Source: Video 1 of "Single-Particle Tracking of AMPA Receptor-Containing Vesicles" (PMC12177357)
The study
A methods paper on following AMPA receptors inside living neurons. HaloTag is inserted by CRISPR/Cas9 into the native Gria1 gene of cultured rat hippocampal neurons, so that endogenous GluA1 carries HaloTag (GluA1-HT) and can be labelled with dye-conjugated ligand.

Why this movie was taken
It illustrates the block-and-chase labelling and the kind of recording used for tracking. Existing GluA1-HT is first labelled with JF646 ligand while cycloheximide stops protein synthesis; these are washed out, synthesis recovers (3 h in the protocol), and JF549 ligand then labels newly made GluA1-HT. One dendrite is shown in three panels: left, existing GluA1-HT (JF646, grey); centre, newly synthesized GluA1-HT (JF549, grey); right, merge (JF646 magenta, JF549 green). The paper does not explain the thin blue outline. The protocol images both channels simultaneously in a single plane at 37 °C with HILO illumination, at 20–50 ms exposures; the exact interval of this movie is not given. 400 frames, no printed clock. Scale bar 10 µm.

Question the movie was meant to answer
How are the existing and newly made GluA1-HT signals distributed in the dendrite, and how does each behave over time?

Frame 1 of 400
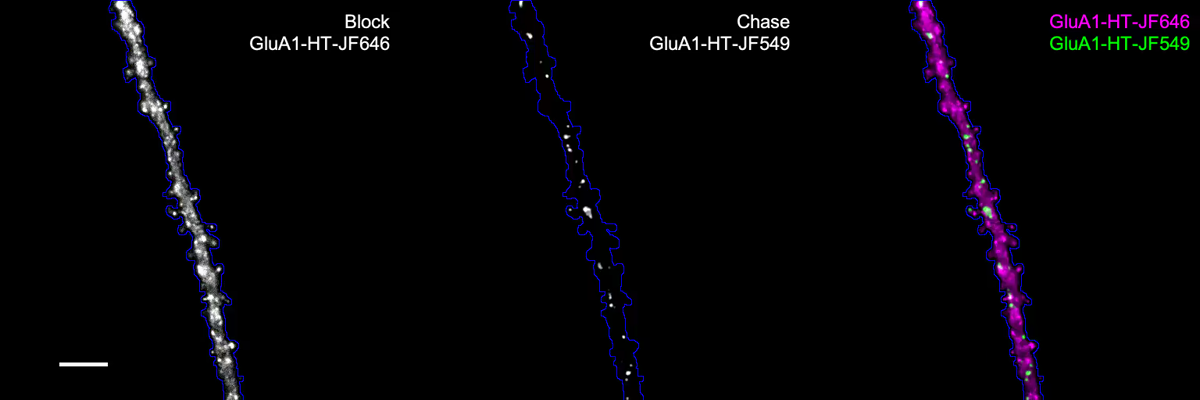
A spiny dendrite of a hippocampal neuron holds its AMPA receptors in several pools: in the plasma membrane of the shaft, concentrated at synapses on spine heads, and inside ER, endosomes and transport vesicles. GluA1 is a pore-forming subunit of these glutamate-gated channels. From other work, newly assembled receptors leave the ER and travel in vesicles moved along microtubules by kinesin and dynein, with pauses, before exocytosis and capture at synapses. Here the HaloTag on native GluA1 separates receptors by age, so the movie can ask whether young receptors move differently from the established stock.

At the start, existing GluA1-HT (JF646) is abundant throughout the shaft and picks out the short lateral protrusions, many ending in a bright spot, as expected for receptors gathered in spine heads. The brighter patches within the shaft could be shaft synapses, internal membranes or overlapping structures; this label alone cannot tell. Newly made GluA1-HT (JF549) occupies only about twenty discrete puncta, mostly within the shaft, with one larger cluster midway along. A few hours of synthesis has thus supplied a small, packaged population, probably vesicles or endosomes. One frame cannot show which are travelling and which are parked.

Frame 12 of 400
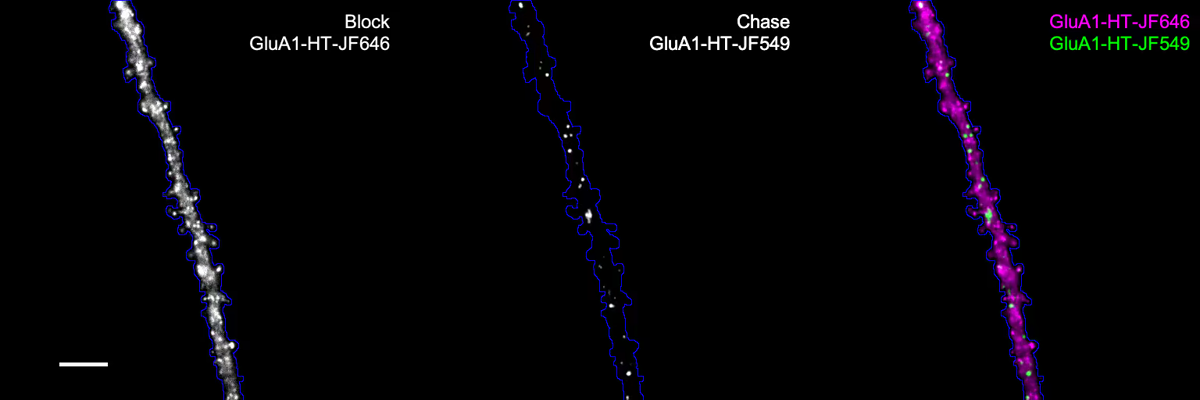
Newly made GluA1 is mostly held in place over this short interval, with small local rearrangements and no long run along the shaft. Most JF549 puncta keep their positions, as expected if their carriers are paused, tethered or confined by crowded cytoplasm. The clearest movement is near the upper end, where a bright body drifts about 1 µm up the shaft and then gives way to two dimmer spots about 2 µm apart, perhaps carriers separating.

The midshaft cluster changes from an oblique, elongated shape to a compact body with a small tail. It is probably several neighbouring compartments shifting against one another, or one endosome changing shape. Higher in the shaft, two touching puncta separate while a nearby pair comes together into one spot. These could be fission and fusion, but separate vesicles passing within the resolution limit would look the same.

A punctum overlies the spine beside the midshaft cluster for the first eight frames and is then lost, and some shaft puncta dim. Movement out of the focal plane or bleaching could explain this, so it is not evidence of exocytosis. Existing GluA1 keeps its shaft and spine pattern, consistent with a large, stably placed pool.

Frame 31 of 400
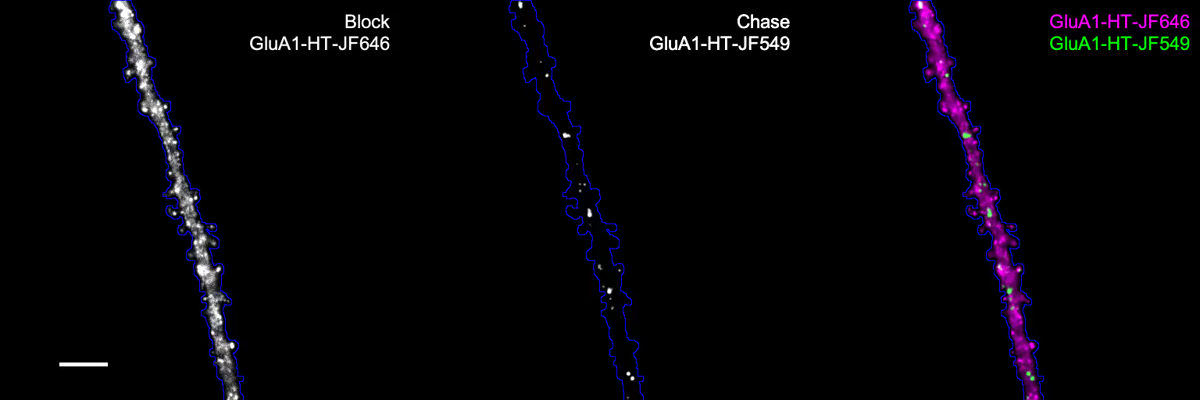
Newly made GluA1 now includes carriers in directed motion. In the thin shaft about 16 µm above the midshaft cluster, a bright JF549 punctum moves steadily down the shaft for about 2.5 µm and then fades. It is visible in nearly every frame, so this is one carrier's path. Near the upper end a dimmer spot moves the other way. From other work on these vesicles, such directed movement needs microtubules and is sharply reduced by nocodazole (PMC11326776), so kinesin and dynein are the likely motors, though neither is seen here.

About 20 µm above the cluster, two side-by-side puncta close into one bright, elongated body, by fusion or overlap. A third, 2 µm above them, fades where it stands and does not join. In the lower shaft one site brightens while another about 4 µm below it weakens, yet both stay within about 1 µm of their places and nothing is seen to pass between them. Focus or bleaching could explain that exchange of brightness. Near the lower end, a second punctum appears beside a persistent one.

The midshaft cluster compacts without leaving. Existing GluA1 in spine heads stays put; only the fine shaft texture varies.

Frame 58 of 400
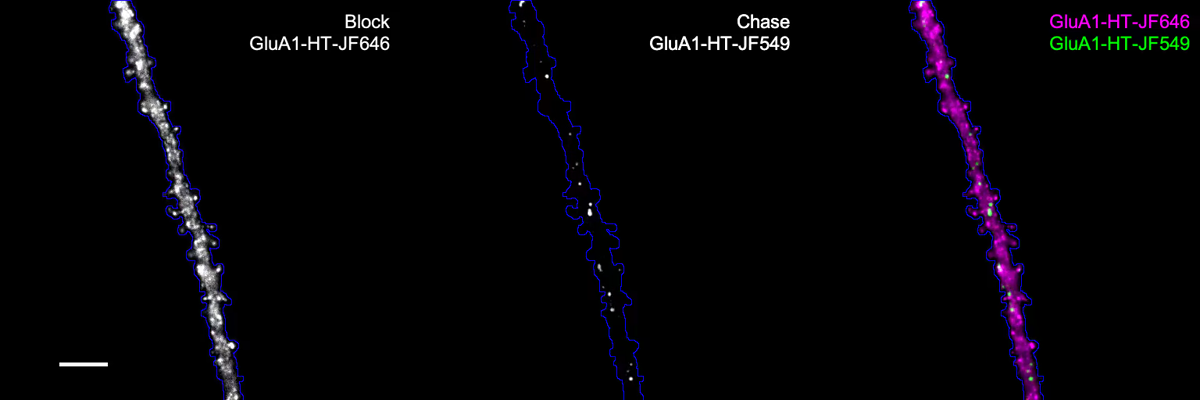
A carrier of newly made GluA1 makes a directed run toward the midshaft cluster. A JF549 punctum about 7 µm above the cluster sets off soon after the interval begins and is visible frame after frame for roughly 5 µm, at up to about 0.25 µm per frame, until it sits against the cluster's upper side. Such a sustained, one-way path is what a microtubule motor would produce; diffusion would not hold one direction. At the upper end, another carrier travels about 3 µm up the shaft into the bright body there, and soon afterwards a punctum leaves that body down the shaft. The same stretch therefore carries traffic both ways.

The elongated body about 20 µm above the cluster separates into two spots, closes again, then loses most of its signal where it stands. No carrier is seen to leave it, so bleaching or loss of focus fits better than transport. Other thin-shaft puncta flicker at fixed places.

In the lower shaft, both sites shift by less than 1 µm while the lower one regains brightness. One of the pair near the lower end fades abruptly in place. Existing GluA1 stays in its spine heads.

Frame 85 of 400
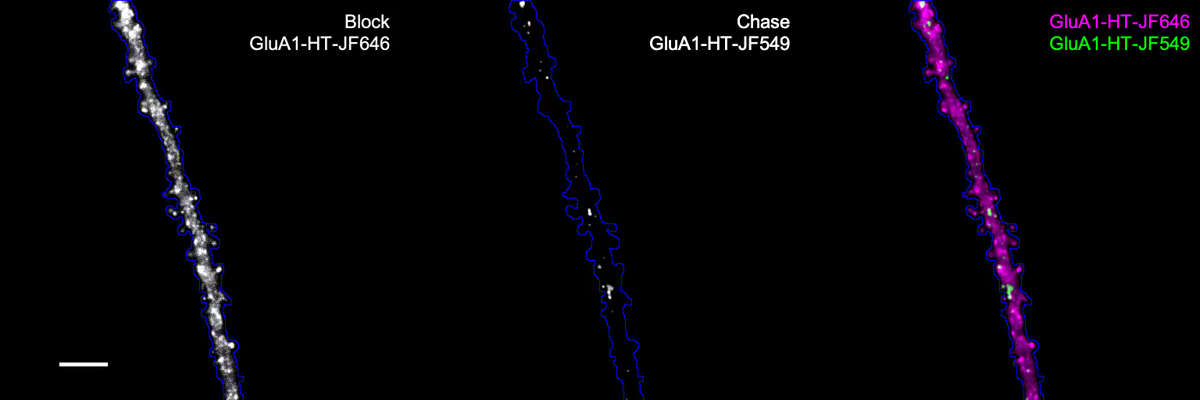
Newly made GluA1 is now moving along several stretches of the dendrite, in both directions. The carrier that had reached the midshaft cluster slides along its side, making it look double, and a punctum then emerges just below. It is probably the same carrier passing a larger resident compartment without stopping, although the two overlap too closely to prove it. In the thin shaft, a punctum that starts about 13 µm above the cluster moves steadily up the shaft by almost 3 µm. At the upper end, two carriers run down the shaft, roughly 5 µm each, and end within about 2 µm of one another. Opposite runs fit cargo drawn by either kinesin or dynein, but dendritic microtubules have mixed polarity, so direction alone does not identify the motor.

In the lower shaft, about 20 µm below the midshaft cluster, JF549 brightens and lengthens into a tight group. The spot about 4 µm farther down fades where it stands, so it is not seen to supply the group; compartments coming into focus there are as likely.

Puncta above the cluster and near the lower end fade in place, by defocus or bleaching. Existing GluA1 remains in its spine heads.

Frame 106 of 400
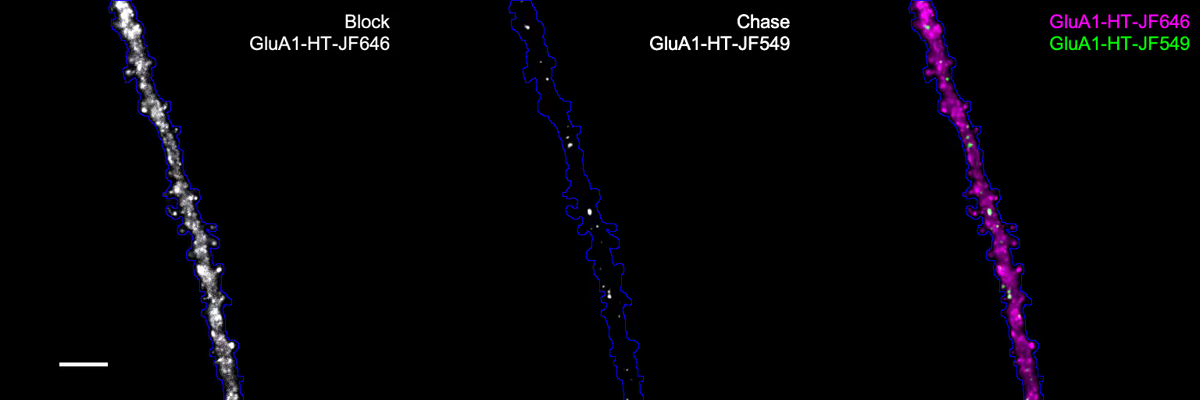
Newly made GluA1 carriers make some of the clearest runs so far. From the upper end, a JF549 punctum travels about 5.5 µm down the shaft at roughly 0.3 µm per frame without a long stop. The carrier that emerged below the midshaft cluster continues down by about 3 µm. In the thin shaft, the upward-moving punctum reaches a point about 17 µm above the cluster and halts there, becoming the lowest and brightest of a short row. Its path is continuous, so motor-driven transport followed by a pause supplied this site; the weak spots above it flicker at fixed places.

The lower-shaft group loosens but is not vacated: separate puncta remain at its upper, middle and lower parts, and a faint one lies about 5 µm below. This fits neighbouring compartments resolving from one another. A bright site about 8 µm above the group falls abruptly to weak signal late in the interval, where bleaching, defocus or departure would look alike.

The midshaft cluster, with the carrier gone, is again one compact spot. Existing GluA1 remains in the same spine heads, but a small JF646 punctum begins moving down the upper shaft late in the interval, so some older receptors travel too.

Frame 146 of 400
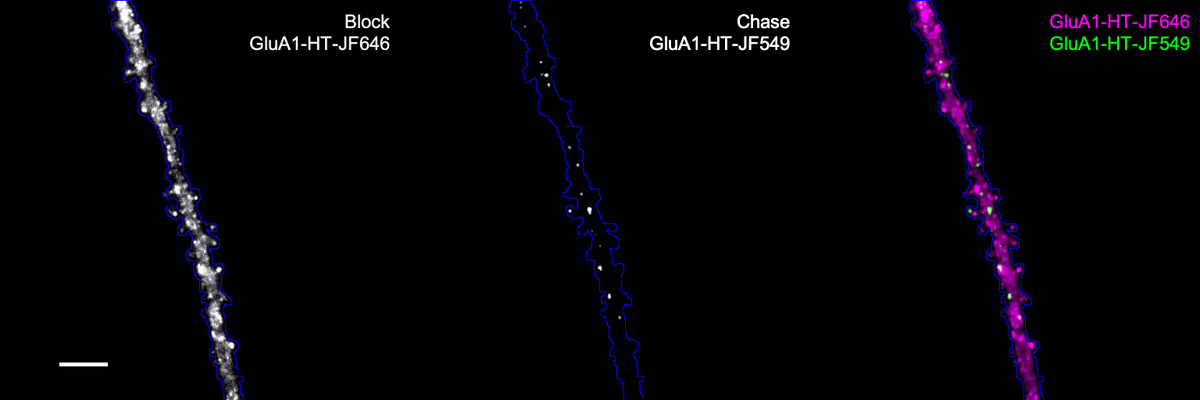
Newly made GluA1 appears over a spine while a carrier continues its journey down the shaft. A JF549 punctum comes up suddenly in the lateral protrusion beside the midshaft cluster, overlying a head already rich in existing GluA1, and is seen in almost every frame for the rest of the interval. It is probably a carrier in the spine or receptors captured there, but no path from the shaft is seen, and this label cannot tell internal from surface receptors. Refocusing is also possible.

The carrier moving down from the midshaft cluster pauses about 6 µm below it for some 15 frames, brightens there, then sets off again and is almost 9 µm below by the end. This is run, pause and run by one carrier. A site about 14 µm below the cluster brightens abruptly while the carrier is still several micrometres away, so the carrier did not deliver that signal.

In the thin shaft, a punctum moves about 2 µm up from the row's main spot, and signal is soon back at the main spot. One of the lower-shaft puncta fades in place, while the brightest stays. Existing GluA1 remains in its spine heads, and a JF646 punctum moves about 2.5 µm down the upper shaft.

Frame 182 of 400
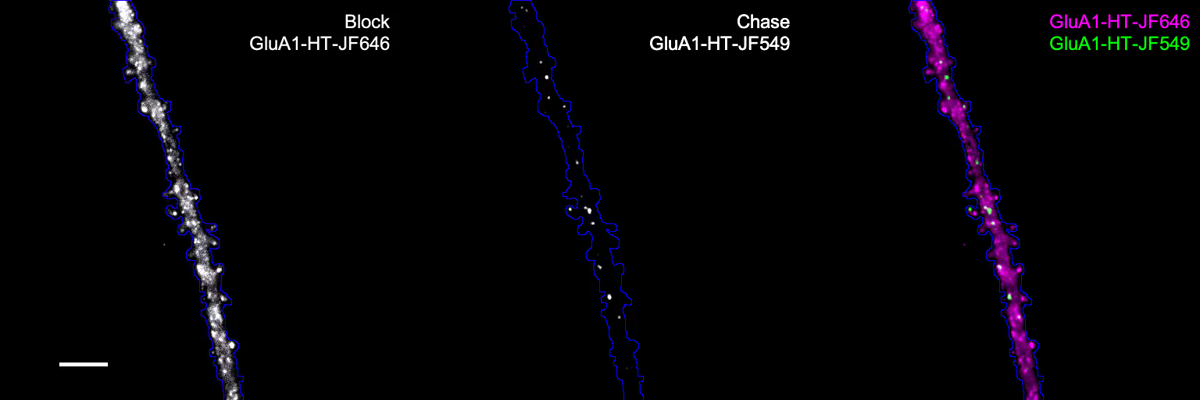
Newly made GluA1 completes one long run while another begins. The carrier moving down below the midshaft cluster advances about 2 µm more, ending some 11 µm below the cluster, where it dims and leaves only intermittent signal. If it is the punctum that set out above the cluster, it has covered almost 20 µm of shaft. Near the upper end, a new carrier enters and starts slowly down the shaft.

The two strong lower-shaft sites keep JF549 signal throughout, probably as parked or tethered compartments. The midshaft cluster acquires a small neighbour on its upper side. A separate punctum appears about 4 µm below it and moves up by about 1 µm, so a carrier is approaching from below. In the upper shaft, one of a close group fades where it stands; puncta seen later about 5 and 8–9 µm below the main spot cannot be linked to it.

The spine punctum disappears for about twelve frames, then returns in the same head, where existing GluA1 stays bright. Intermittent signal in a fixed head could mean changing position within the spine or a second arrival; it is not secure evidence of lasting capture. Existing GluA1 remains in its spine heads.

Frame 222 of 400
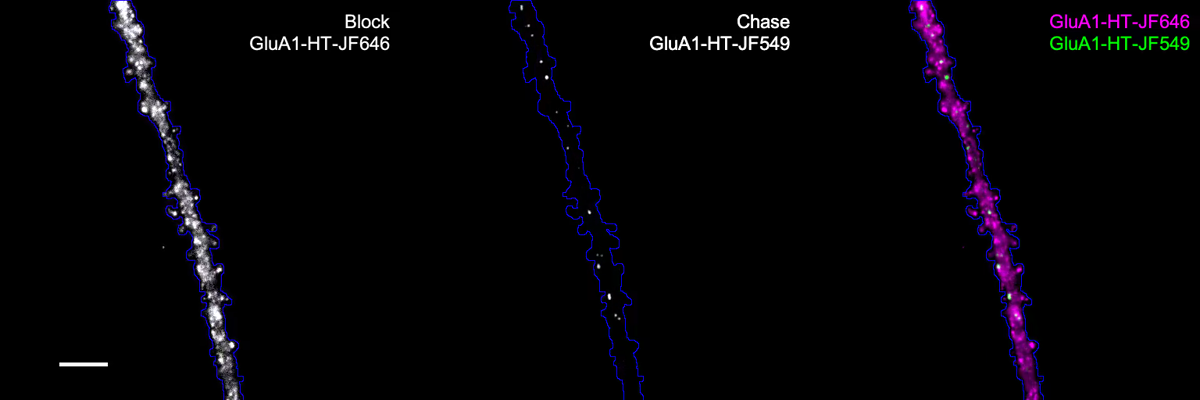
Newly made GluA1 has gone from the spine beside the midshaft cluster, while carriers keep travelling through the shaft. The spine punctum is briefly seen again, then stays absent, although existing GluA1 still marks the same head. Because both labels are imaged in one plane, defocus of the whole spine is unlikely. The cargo may have left, been inserted and dispersed, or bleached, but no exit path is visible.

Near the upper end, the carrier that recently entered moves about 4 µm down the shaft in short runs separated by pauses, and a second punctum ahead of it moves about 2 µm the same way. In the upper shaft, another small punctum runs about 2 µm down and fades. Below the midshaft cluster, a punctum moves about 2 µm up the shaft until it meets the cluster, so traffic again goes both ways. The cluster then loses most of its signal in place, with no carrier seen to leave, which points to bleaching or defocus at least as much as export.

In the thin shaft, puncta brighten and dim at a few fixed places. The two lower-shaft sites remain occupied; below them a spot disappears, returns brightly nearby, then becomes a close pair.

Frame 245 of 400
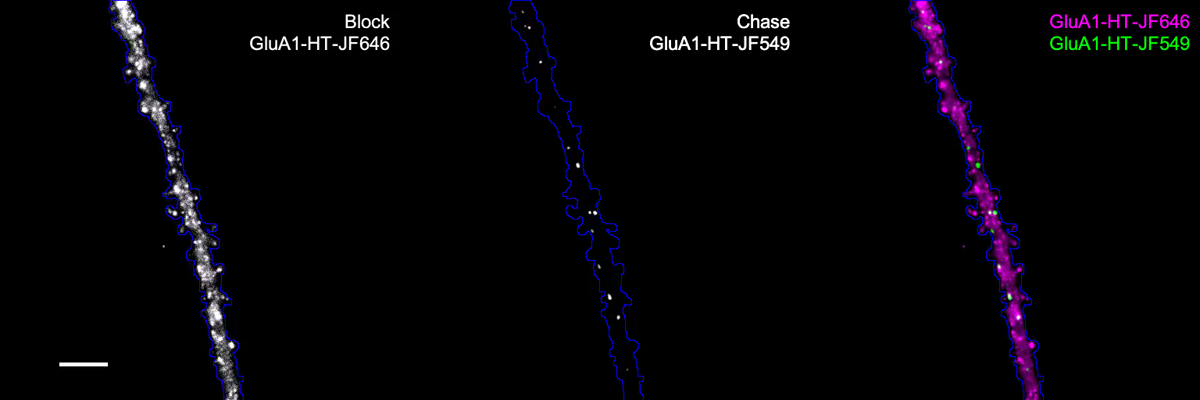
Newly made GluA1 shows an abrupt loss, a sudden gain and one slow traveller. In the upper shaft, a JF549 punctum that had stayed within about 1 µm of one place since the start vanishes from one frame to the next, while its neighbour about 4 µm above stays. No moving punctum succeeds it. Rapid exit from the focal plane, exocytosis with dispersal, or bleaching would each look like this, so the cause is open. Beside the midshaft cluster, down to one small spot, a partner appears just as suddenly about 1 µm away, and the pair then holds; no path led to it.

Near the upper end, the carrier seen entering earlier advances more than 1 µm down the shaft, pauses, and slips back by up to 1 µm. In the thin shaft, a site about 12 µm above the cluster brightens and flickers without moving, and a spot about 5 µm below it behaves likewise, so nothing shows exchange between them.

The spine shows no clear return of JF549. The two lower-shaft sites keep their cargo, and the close pair below them condenses, through merging or overlap. Existing GluA1 holds most spine heads, but one about 11 µm below the midshaft cluster has dimmed by more than half while others keep their brightness.

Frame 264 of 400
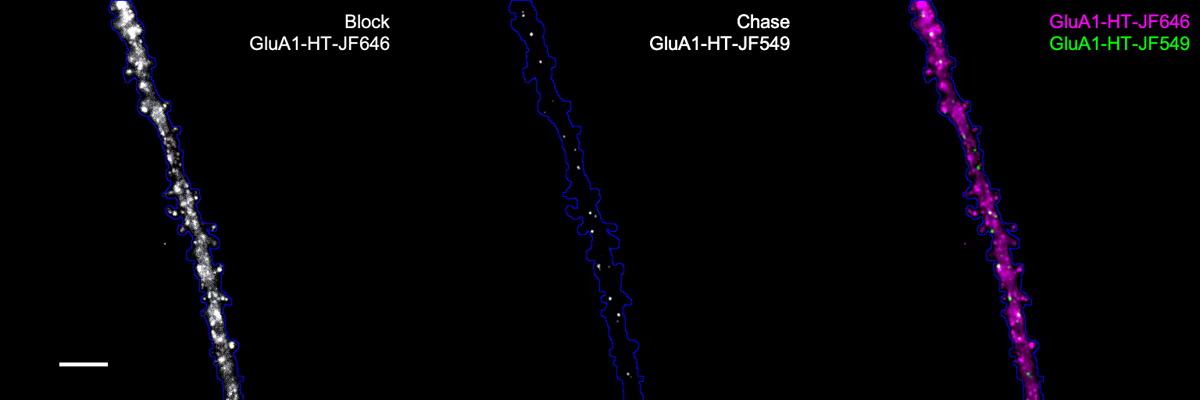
Newly made GluA1 makes small excursions at midshaft while the traveller near the upper end moves on. One member of the midshaft JF549 pair steps about 1.5 µm down the shaft, comes part of the way back, then weakens. Its path is continuous, so this is a true reversal: motors could be engaging in turn, or the carrier could be moving on a tether. A separate punctum about 4 µm below the cluster flickers without moving and is not its destination.

The upper-end carrier advances about 2 µm down the shaft in one short run and pauses again. In the thin shaft, the bright punctum about 12 µm above the midshaft cluster dims and recovers in place, while a faint one farther up begins to move down. Fluctuation at a fixed point is more easily explained by axial movement than by shedding cargo, and no carrier is seen leaving.

The lower-shaft sites keep cargo. The bright spot below them briefly doubles, which favours neighbouring carriers over lasting fusion. A faint spot near the lower end becomes bright and shifts by about 1 µm. Most existing GluA1 keeps its place in spine heads, so these JF549 movements are not movements of the whole dendrite; the one fading head is fainter still.

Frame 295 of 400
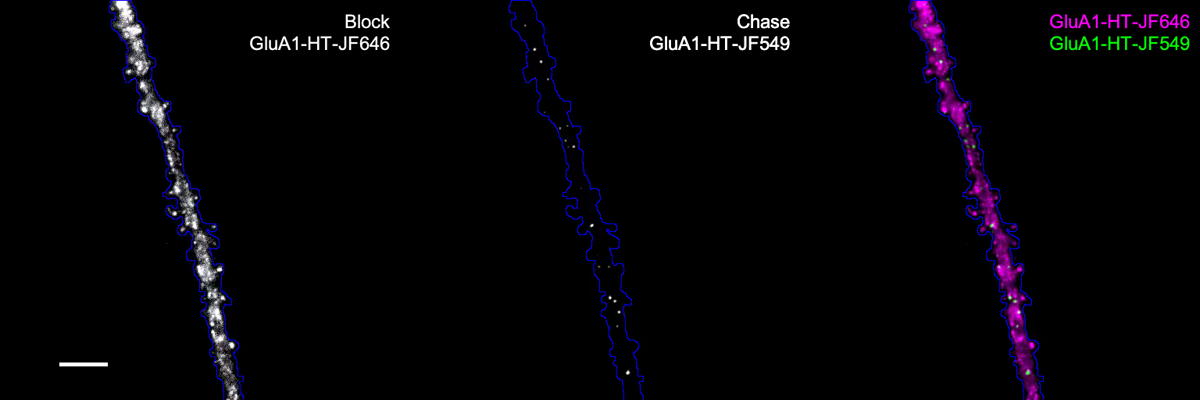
Newly made GluA1 continues its stepwise journey down the upper shaft while several parked carriers fade. The upper-end traveller covers almost 3 µm in about ten frames, then slows and creeps on, nearly 4 µm in all. Fast and slow phases of one continuous path fit a carrier alternating between motor-driven movement and confinement. In the thin shaft, a small punctum moves about 1.5 µm down and stops just above a persistent pair. The bright punctum about 5 µm below that pair falls to weak, intermittent signal without leaving its place.

One member of the midshaft JF549 pair is lost and the other dims. A punctum farther below disappears late, and one then comes up about 3 µm below the cluster site; a short step up the shaft would fit, but no path joins them. Existing GluA1 is also strong there, so old and young receptors might share an endosome, but overlap within this crowded shaft would look the same.

Of the two lower-shaft sites, the lower gains a companion about 1 µm away, forming a short row with the spot below, whereas the upper weakens by the end. Most existing GluA1 remains in its spine heads, but the fading head below midshaft has lost nearly all its JF646, through receptor loss, local bleaching or a change in that spine's focus.

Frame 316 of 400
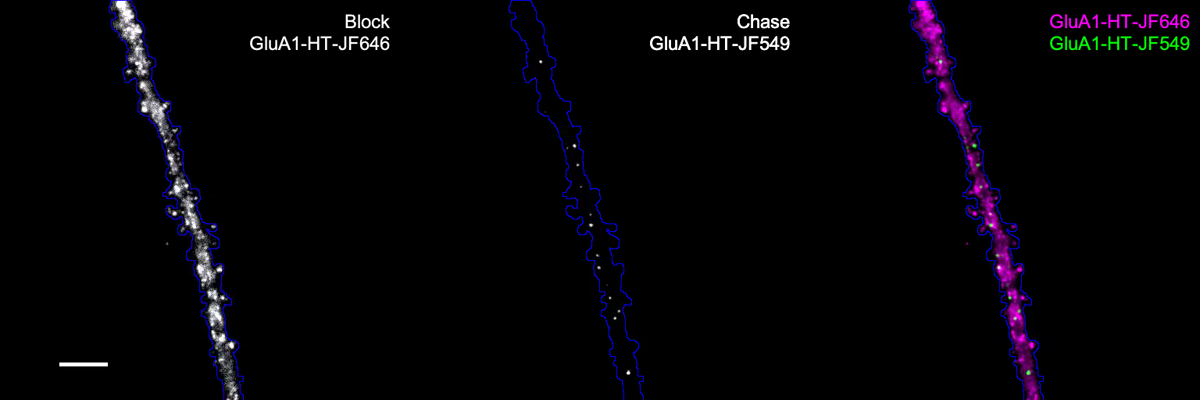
Newly made GluA1 mostly keeps its stopping places, with brief gaps, while a few carriers move between them. In the lower-shaft row, one JF549 spot is missing for only a few frames before returning, and another near it weakens. Just below, a punctum shows at successive points about 2 µm up the shaft and ends as the lower member of a close pair, so a small carrier probably stopped there, although it is lost for some frames on the way.

Near the upper end, the travelling carrier moves about 2 µm farther down the shaft, then dims and is seen only intermittently as it nears a resident punctum. The resident stays bright, so the two are separate.

The punctum just below the old midshaft site flickers early, then becomes steady; a weak spot at the cluster site itself has been present throughout. About 8 µm farther down, two puncta spaced along the shaft hold. In the thin shaft, one bright spot remains as weaker neighbours fade.

The spot near the lower end persists, as expected for a tethered compartment. Existing GluA1 keeps most spine heads, but two more near midshaft have dimmed to about half or less, so this older pool is not uniformly unchanging.

